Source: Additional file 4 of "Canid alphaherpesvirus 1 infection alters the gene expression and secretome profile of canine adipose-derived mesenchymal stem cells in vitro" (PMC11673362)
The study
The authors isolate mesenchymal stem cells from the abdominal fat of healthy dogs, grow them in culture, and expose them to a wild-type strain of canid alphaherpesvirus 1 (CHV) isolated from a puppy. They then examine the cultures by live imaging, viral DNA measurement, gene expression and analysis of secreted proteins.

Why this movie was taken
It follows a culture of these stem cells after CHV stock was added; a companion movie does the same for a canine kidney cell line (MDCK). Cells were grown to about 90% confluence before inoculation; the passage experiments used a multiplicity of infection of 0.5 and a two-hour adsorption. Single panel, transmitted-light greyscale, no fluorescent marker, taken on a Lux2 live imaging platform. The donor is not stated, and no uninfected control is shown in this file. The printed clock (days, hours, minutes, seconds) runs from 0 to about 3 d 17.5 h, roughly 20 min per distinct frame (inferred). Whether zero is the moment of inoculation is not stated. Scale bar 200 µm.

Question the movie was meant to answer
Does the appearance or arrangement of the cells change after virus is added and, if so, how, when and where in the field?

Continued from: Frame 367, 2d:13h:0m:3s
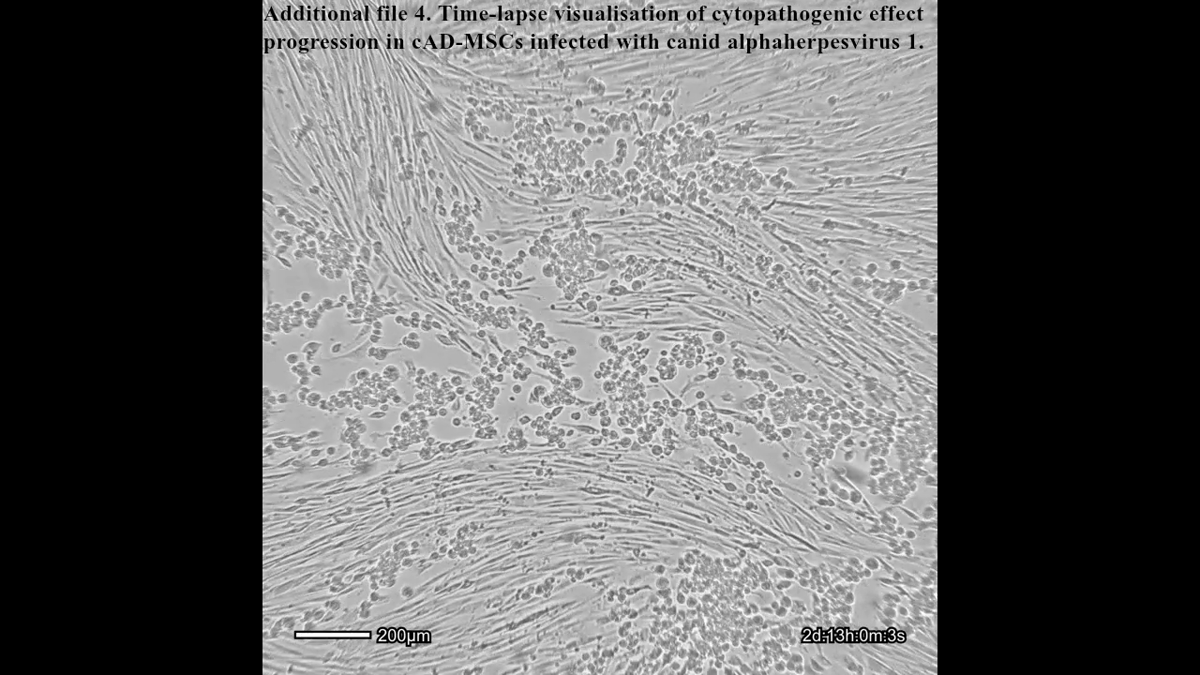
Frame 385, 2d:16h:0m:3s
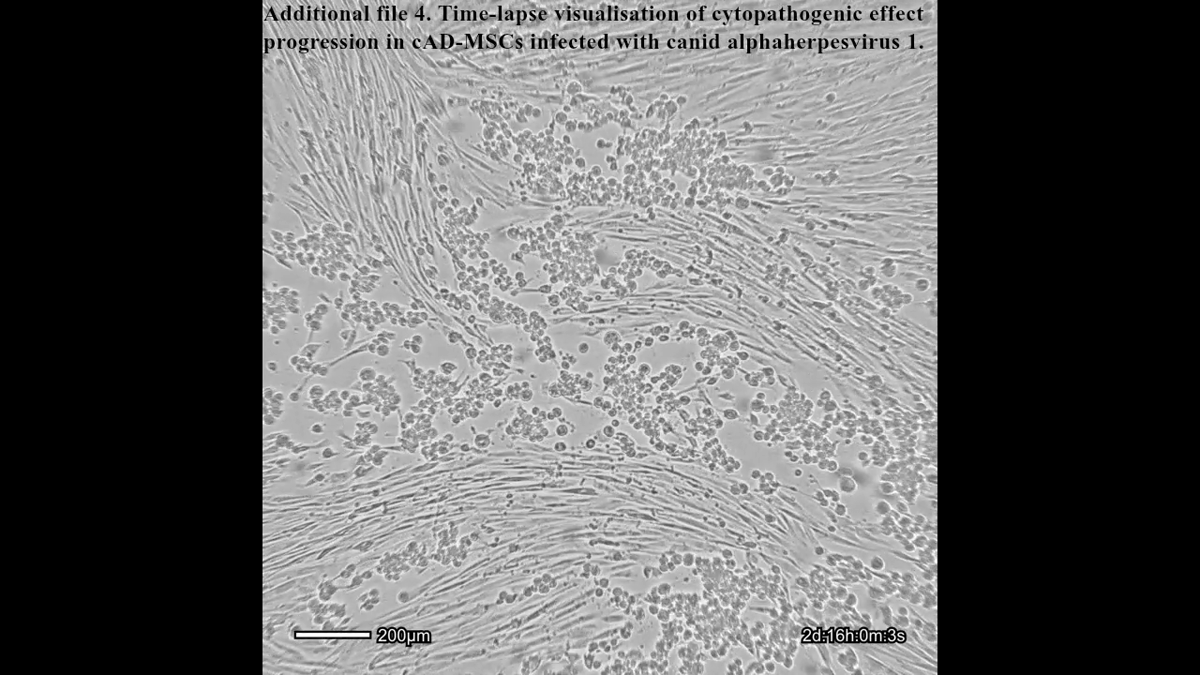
Local rounding is now converting the remaining bridges between foci into loose clusters, and the foci are opening into bare dish faster than the intact arcs are failing. Along the severed inner bend, rounded cells gather into a thick beaded cord, while the central focus gains round cells on its left and lower sides. From about 2 d 15 h, a bare slit is clear between this focus and the bend. The break does not simply keep widening: round cells and clusters shift into its upper part, so its bare area ends about where it began. Loose cells moving in can therefore offset any pull on its edges.

The lower-right focus frays along its left side, where bare inlets cut between small groups of round cells, while its core remains one dense mass. This fits cells losing their grip on the dish while still clinging together. A few blurred bodies near the foci are probably cells lifting off the dish.

The arc below the band remains spread, but its right end thins as neighbouring cells round. This suggests delayed infection rather than resistance there, although retraction could also contribute.

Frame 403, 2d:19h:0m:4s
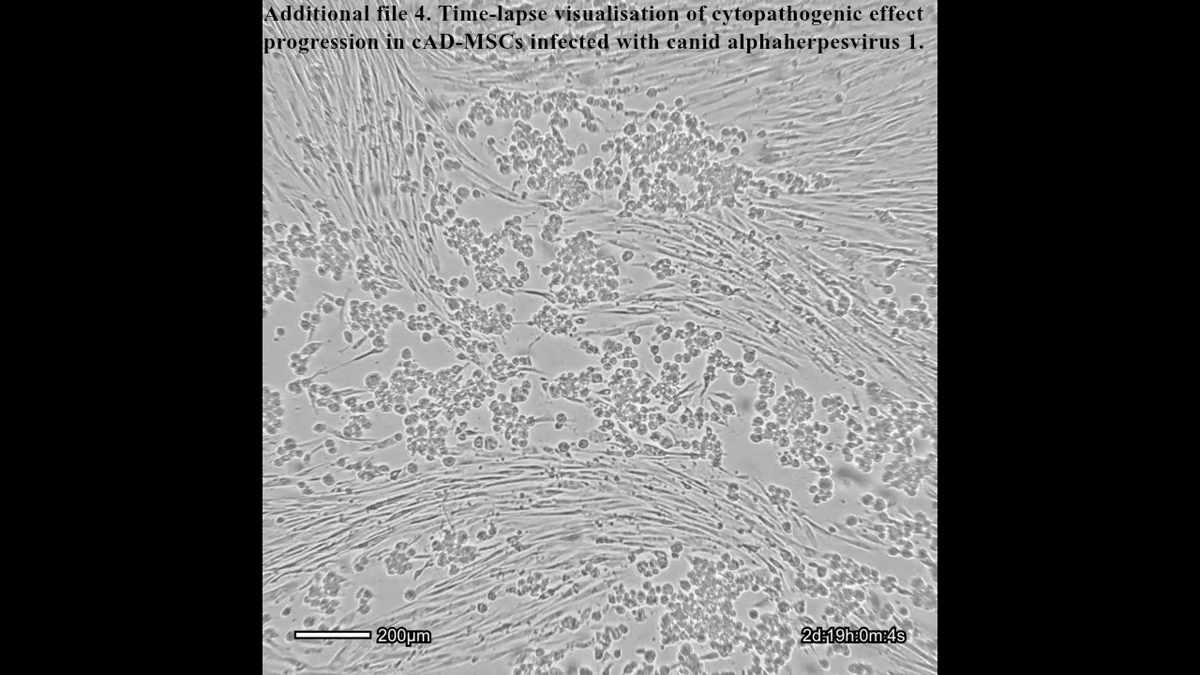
Rounded cells are now coarsening into compact, separate clumps as their last anchors to the dish give way. The beaded cord on the severed inner bend loses its lower attachment around 2 d 17 h. Its free end draws upward, and by 2 d 18 h the cord has condensed into two clumps, while the bare space below widens again. The central focus likewise tightens into a rounded mass while the string of round cells on its right breaks up. Persistent cell-cell adhesion would favour this compaction once dish adhesions fail; thin threads between clumps are probably retraction fibres.

The lower-left focus also breaks into islands, while the upper focus extends along its stream to the right. More round cells dot the right-hand stream, fitting continued local spread. Yet the broad lower arc and upper-left stream remain mostly spread, so this interval shows more reorganisation of damaged cells than collapse of new territory.

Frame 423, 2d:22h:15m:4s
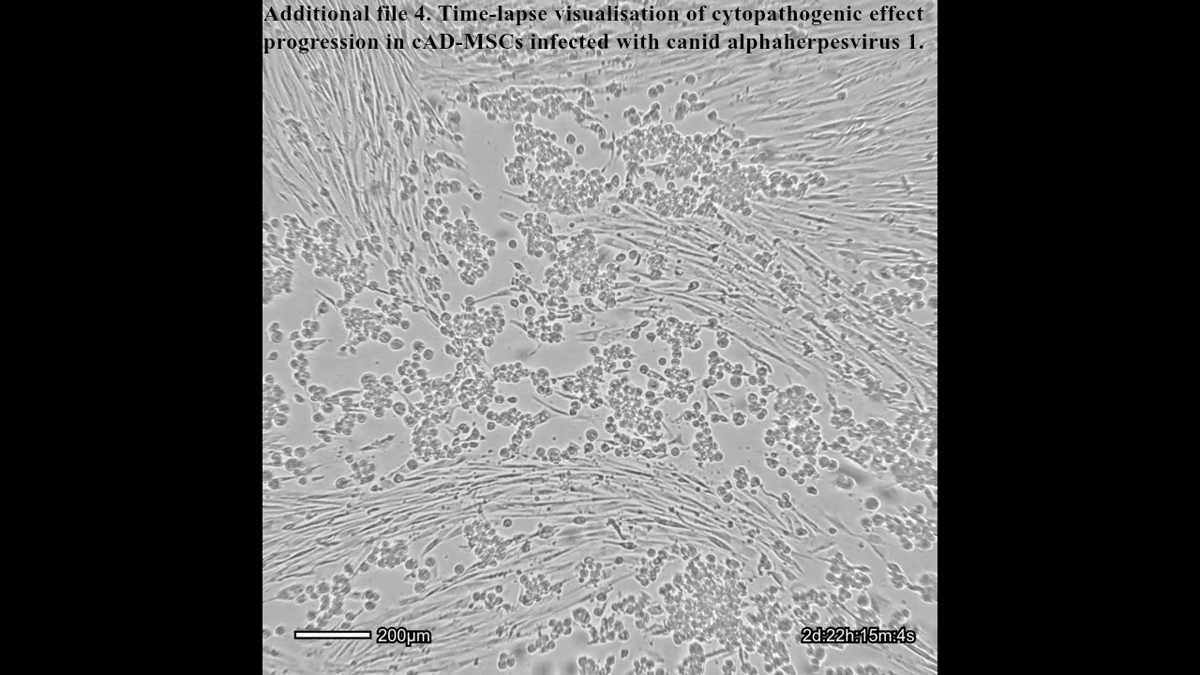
Another load-bearing strand fails, and the damaged areas join across it. The spindle cells linking the upper-left stream to the upper focus thin out one after another over about three hours: the upper strand parts from the focus first, and the last narrow link draws out until about 2 d 21 h 45 min. By 2 d 22 h 15 min all that remains is a short remnant on the focus and retracted stubs on the stream, and one bare channel runs from the upper focus down past the severed bend. This strand-by-strand loss beside hours of neighbouring rounding fits tension passing to fewer and fewer anchored cells until the last let go; the break itself does not show whether those cells were infected.

The central focus did not stay a compact ball: it loosens and lengthens, meeting the cluster on its left, while spindle cells below it round up. Clumps therefore remain loosely bound and can be reshaped as neighbouring anchors fail.

Below the broad arc, more spindle cells give way to round clusters, and the arc's right end thins further. Its core stays aligned, so damage is now encroaching from both sides, as expected if infection is spreading locally.

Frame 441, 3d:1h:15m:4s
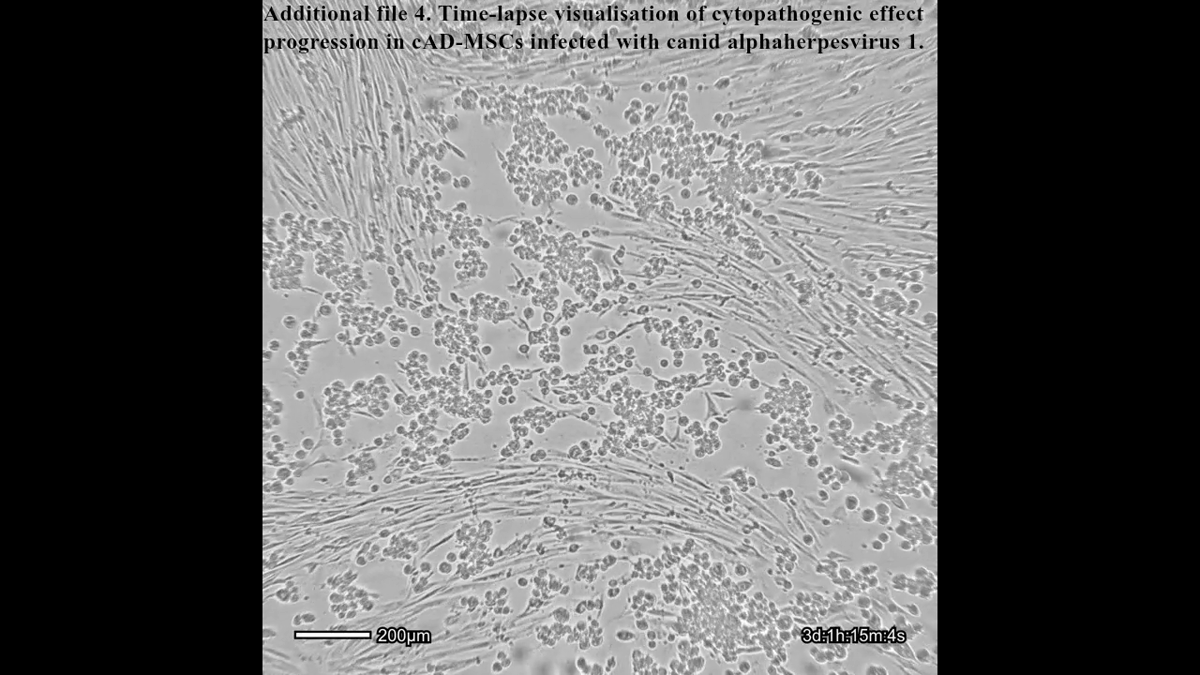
The sheet is now failing mainly by attrition at the edges of its surviving streams, without another sudden break. Along the inner edge and lower end of the upper-left stream, spindle cells give way to more round cells, and the left end of the central stream frays in the same way. Below the broad arc, round clusters become more extensive and a bare patch opens among them, while the arc's core stays aligned. This gradual border loss fits continued local spread of virus, though retraction after neighbours detach may add to it.

Inside the damaged zone, rounded cells regroup rather than clear away: the left group of the upper focus joins the row above it, while the column left of centre splits into smaller islands. Cell-cell contacts or residual fibres probably still bind them. A few isolated spindle or branched cells remain spread between clumps, so some cells keep dish adhesions even here; whether they are uninfected or only delayed cannot be seen.

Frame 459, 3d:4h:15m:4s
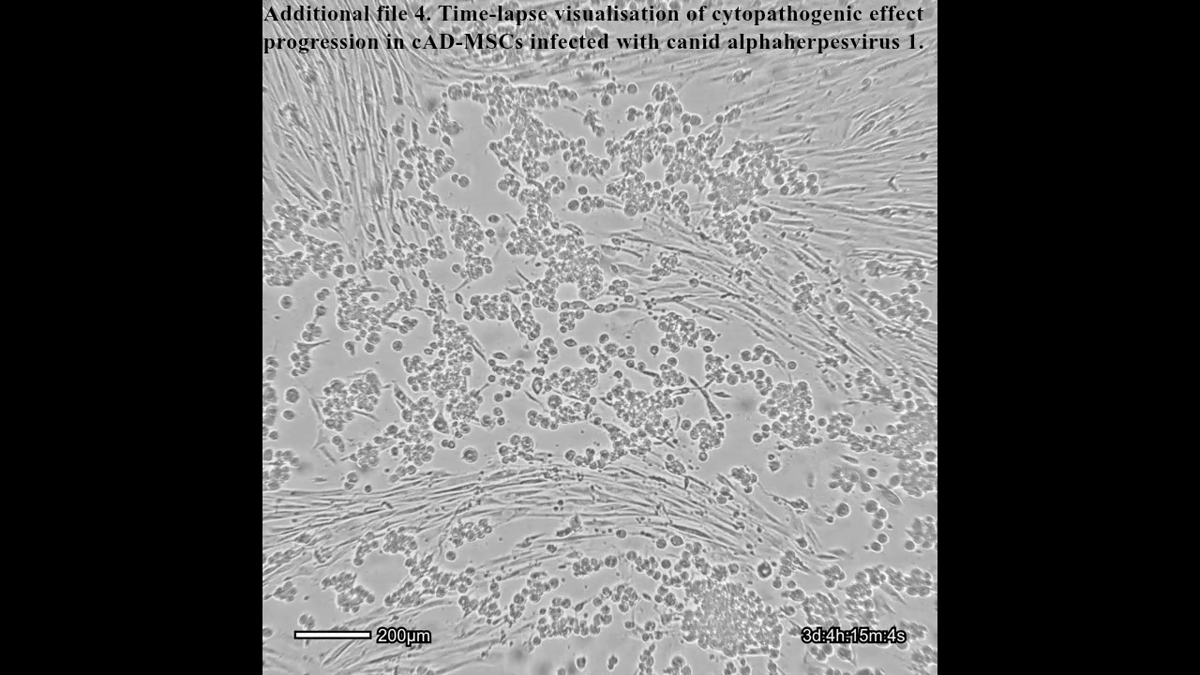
The surviving streams keep eroding from their edges while the detached cells behind them go on rearranging, so the pattern continues without a new break. Spindle cells at the lower end of the upper-left stream give way to more round cells, and below the broad arc rounded cells now form longer rows and looser clusters beside enlarging bare spaces. The arc's core stays taut and aligned, which fits damage advancing gradually from its borders, probably through continued local spread.

Rounded cells shift between the upper and central foci and bridge much of the space separating them, while the central focus opens a small hole. The lower-right focus tightens into a denser granular mass. Cell-cell adhesion and pulling by residual fibres could explain both regrouping and compaction.

Among the clumps, one thin cell is stretched out by about 2 h 45 min on day 3 and no longer clearly spans that space by 4 h 15 min. A few cells therefore still grip the dish or neighbouring clumps, though this one may have been pulled passively.

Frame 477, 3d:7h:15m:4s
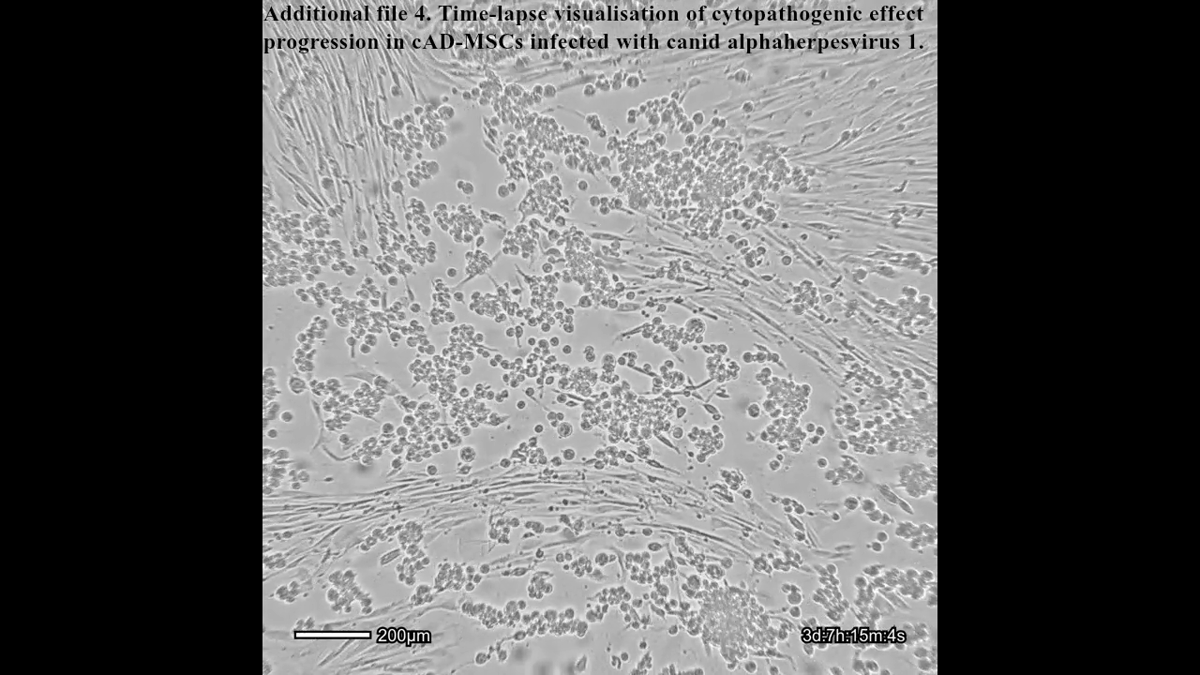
Dish adhesion keeps failing at the edges of the surviving streams, while the cells already released gather into larger, tighter masses. Parts of the upper focus that were separated by small bare spaces join by about 3 d 5 h 15 min and then form one dense mass of round cells roughly 450-500 µm across. The cluster above the broad arc also tightens, and the hole in the central focus is no longer evident. Such merging needs little new infection: loosely anchored cells that still adhere to one another could be drawn together by residual fibres, or simply drift into contact.

New loss continues and does not slow relative to the previous interval. Below the arc, the thin side strands dwindle to isolated spindle cells among round ones and bare dish expands between the clumps, while the left end of the central stream thins. The arc's core stays taut, consistent with damage advancing inward through delayed local spread. A few elongated or branched cells persist between clumps, so dish adhesion is not lost everywhere even within the damaged zone.

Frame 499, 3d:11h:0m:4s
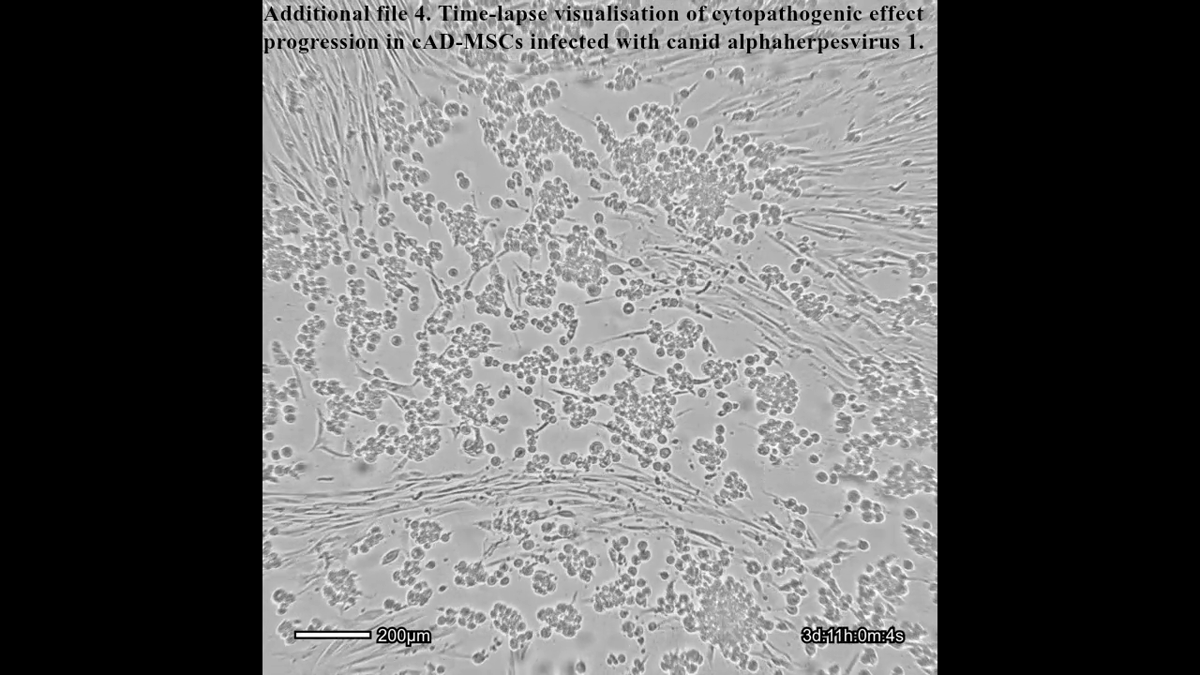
Released cells are now dividing into smaller, tighter clumps as well as merging, so the earlier consolidation was not one-way. The underside of the cluster just above the broad arc peels away as a diagonal cord of round cells and a few spindles, distinct by about 3 d 9 h 15 min, which then partly breaks up. The column to the right of that cluster splits into two compact balls, and the chain below the broad arc separates into discrete clumps. Lingering cell-cell adhesion probably rounds up each group, while the last strands to the dish or neighbouring cells pull groups apart until they fail.

Fresh loss remains confined to edges: most thin strands beneath the arc give way to round cells and fragments, and more round cells line the inner edge of the upper-left stream. The arc thins modestly, but its core stays stretched and aligned, so some cells still bear tension after more than a day beside extensive damage. Delayed infection or lower susceptibility could explain this; morphology cannot tell which.

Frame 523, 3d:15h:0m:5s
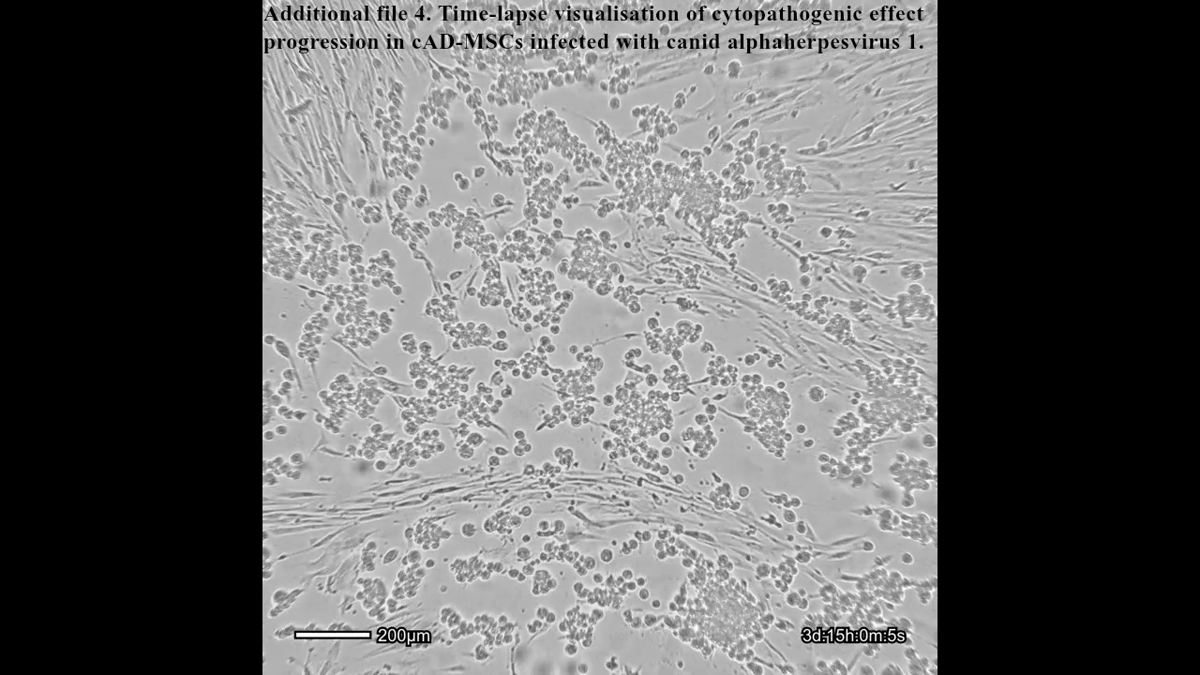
Released cells keep exchanging partners while the remaining attachments fail a few at a time, so clump size no longer tracks new infection well. A thin strand still stretched between clumps left of the central focus at 3 d 11 h 30 min is gone by 12 h 15 min. The cells below it later form a separate island, with bare dish between them and the larger mass beneath. Conversely, the two compact balls to the right of the cluster above the broad arc touch by about 3 d 12 h 15 min and then fuse into one elongated clump, so their earlier split was temporary. Persistent cell-cell stickiness, with pulling by residual fibres, probably explains both outcomes.

Fresh loss stays modest and marginal: the last branched strands beneath the broad arc give way to round cells, and the lower end of the upper-left stream thins. Bare dish still expands as clumps tighten and draw apart. The arc is sparser too, yet its remaining cells stay long and aligned. They therefore still hold some tension and adhesion, although spindle shape alone does not prove they are uninfected.

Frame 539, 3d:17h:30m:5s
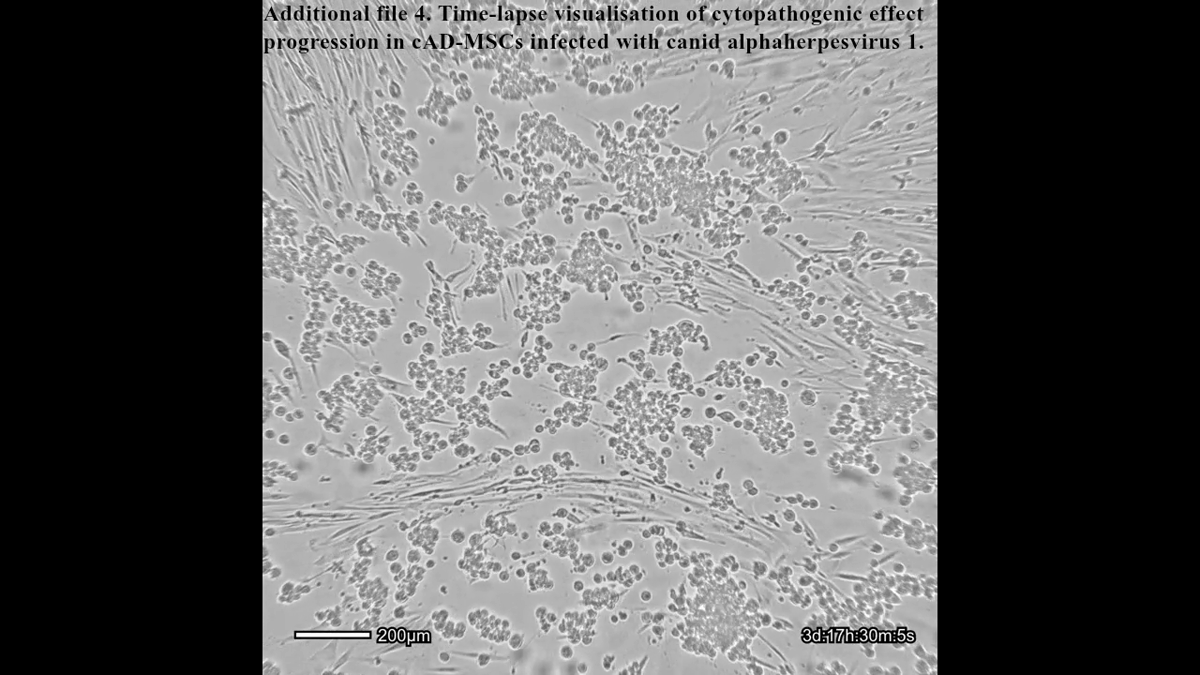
The culture ends this movie with the same two processes still running: released cells regroup while the surviving streams erode at their edges. Beside the upper-left stream, the string of round cells linking the small clumps to the upper focus breaks, leaving compact groups with bare dish between them. Further down, a thin strand loses its upper attachment and draws back to a short, branched remnant. Both fit failure of the last dish anchors while cell-cell contacts persist. Below the broad arc, one clump of round cells shifts toward its neighbour and bears fine branched threads, probably retraction fibres.

More round or branched cells dot the right-hand streams, and the arc looks sparser, with wider gaps between its strands. Its core remains long and aligned, so some cells still grip the dish.

Damage that began in scattered foci and advanced largely through adjoining cells fits locally spreading CHV infection, although without an uninfected control or viral label the movie alone cannot prove it. Whether the survivors are uninfected, delayed or less susceptible remains open.

